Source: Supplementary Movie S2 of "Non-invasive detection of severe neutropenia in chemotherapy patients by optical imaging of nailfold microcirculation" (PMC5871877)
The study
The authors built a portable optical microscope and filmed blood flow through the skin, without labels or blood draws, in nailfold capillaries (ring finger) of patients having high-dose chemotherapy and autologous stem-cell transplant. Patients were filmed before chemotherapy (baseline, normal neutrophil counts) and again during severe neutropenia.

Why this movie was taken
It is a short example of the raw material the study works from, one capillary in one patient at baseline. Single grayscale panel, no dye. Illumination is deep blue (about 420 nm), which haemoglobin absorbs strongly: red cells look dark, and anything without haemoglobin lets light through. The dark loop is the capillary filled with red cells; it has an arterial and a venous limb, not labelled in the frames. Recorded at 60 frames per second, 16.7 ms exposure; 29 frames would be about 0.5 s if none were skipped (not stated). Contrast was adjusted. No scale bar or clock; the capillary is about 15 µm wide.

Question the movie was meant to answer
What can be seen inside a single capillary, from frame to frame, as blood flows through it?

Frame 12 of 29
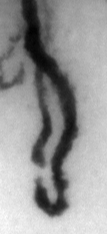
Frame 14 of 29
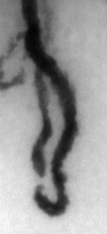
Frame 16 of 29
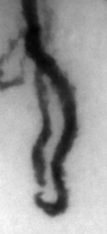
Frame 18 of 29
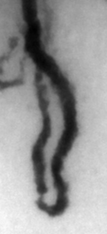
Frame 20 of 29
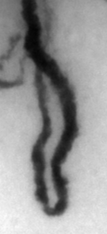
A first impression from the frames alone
Red-cell front stalls, flares and darkens at the bend, then surges past the inner pocket. Seen: the following red cells advance about 5 µm per frame, then only about 3-4 µm (frames 18-19), then about 9 µm (19-20). During the stall their front is blunt, flares toward the inner side and looks denser. The next frame shows an oblique tip running along the inner side. Venous blood moved only slightly farther in the second step, so a change in whole-loop flow explains the surge poorly. Inference: the red cells may have met a soft transparent obstacle, such as a white cell in the roughly neutrophil-sized pocket, and packed against it until it moved aside. This would be mechanical evidence for a cell that transmitted light cannot outline. The alternative is red cells rearranging at a sharp, widening turn, together with uneven frame timing: frame 21 repeats frame 20 and a jump follows.

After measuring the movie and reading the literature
Apparent red-cell surge is a camera timing fault
Red cells seem to stall and then leap past a clear pocket in this one capillary, but the leap happens throughout the blood at once, next to a repeated frame, so it is most likely skipped camera frames and not cells pushing past a hidden white cell.

A gap in the red-cell column runs down the arterial limb of a nailfold capillary. The first reader saw the red cells behind it slow at the bend, flare, darken and then leap, and wondered whether they had packed against an invisible white cell. This is one event in one capillary. The decisive test, the camera's original time stamps, could not be run.

The uneven steps are in the file: 4.4, 4.1, 3.5, 7.5, 0 and 11.8 px. But the leap is not local. Venous texture goes 2.72, 4.96, 0, 5.20, 2.35 px over the matching steps. Jumps on both sides of the freeze appear in 7 of 7 tracked segments, some overlapping, and in a separate side capillary. Frame 21 repeats frame 20 down to the noise, the only such pair of 28. So the reader's own refuting condition, slow-then-fast steps in the venous limb, is met, and the statement that venous blood moved only slightly farther is wrong.

Movie S3 is the same recording; frames 20/21 match its index 1885. Its space-time map has 7 frozen steps at 6 sites in about 3,365 steps, mostly flanked by a jump on at least one side. The fault recurs without regard to this event. That two exposures were lost here is inferred: the implied travel is 3.24 to 5.20 ordinary intervals, median 3.9, in three file steps.

Divided by venous flow, the full-width front shows no clear stall or surge: 1.46, 1.55, 1.29, 1.51. Evidence against a purely technical account should be stated. The inner edge did lag, to 1.21 and 1.11, then recovered to 1.70, while the outer edge first ran ahead and then slowed. A slanted front squaring up in a widening turn would do this, but I could not test that on other events, because the S3 map averages across the vessel. In S3, 20 of 26 strong gap events slowed toward this bend, though only weakly (median ratio 0.89; this event 0.71).

The darkening and flare are relative to the front's own earlier appearance. Gap-free blood is darker in the same places in 4 of 4 frames (1.49 against 1.20 at frame 19) and wider at frame 19 (10.7 against 9.5 px). There is no sign of extra packing.

The paper proposes red-cell accumulation behind gaps as a marker of white cells; Fig. 5 shows this event. These frames give no good evidence for that marker. A white cell in the gap is neither shown nor excluded.

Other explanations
1. Red cells packing against a hidden white cell that then moves aside (about 4%). For: inner edge lagged by about a quarter for two frames, relative OD rose. Against: the surge is shared by distant blood in 7 of 7 segments; front OD below local normal in 4 of 4 frames; front no wider than normal.
2. A real whole-loop pulse (about 4%). For: all limbs speed up together. Against: it would have to last just the two steps flanking an exact repeat; freezes flanked by jumps recur elsewhere in S3.
3. Geometry alone with even timing: rejected as the cause of the surge, since venous and side-vessel blood share it. It is the preferred but untested cause of the remaining shape change.
Whether the gap holds a white cell is not tested by this observation.

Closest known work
Nearest is the source, PMC5871877 (opened): same event and map, and the same general idea of red cells accumulating behind a gap; it does not report this surge or the frame fault in the passages read.
PMC7763965 (opened, keyword passages): gap counting in nailfold capillaries; says a white cell as wide as the capillary interrupts flow; no front mechanics at a bend in those passages.
PMC2740820 (opened, keyword passages): white cells move to the wall after sudden expansions in microchannels; different geometry and size.
PMC10587353 (search abstract only): phase imaging of white cells in human oral mucosa, the kind of test lacking here.
What is left as new: only a technical note that this recording has frozen frames at six sites; nothing biological.

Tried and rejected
Drift: at most 0.2 px, not a cause. First per-event speed fit in S3 gave negative and huge values and was dropped. A longer baseline gave 26 fits, 20 with slowing toward the bend but a median of only 0.89 (6 of 26 sped up), so slowing there is common but weak; this event (0.71) is among the slower ones, and the fits ignore the frozen frames. Candidate repeat at 1476 was rejected: its texture moved. Arterial zero-steps at 3114 and 3158 have no venous match and are not counted. A bright outer remnant moving slowly through the bend after frame 22 is outside the claim and not pursued.

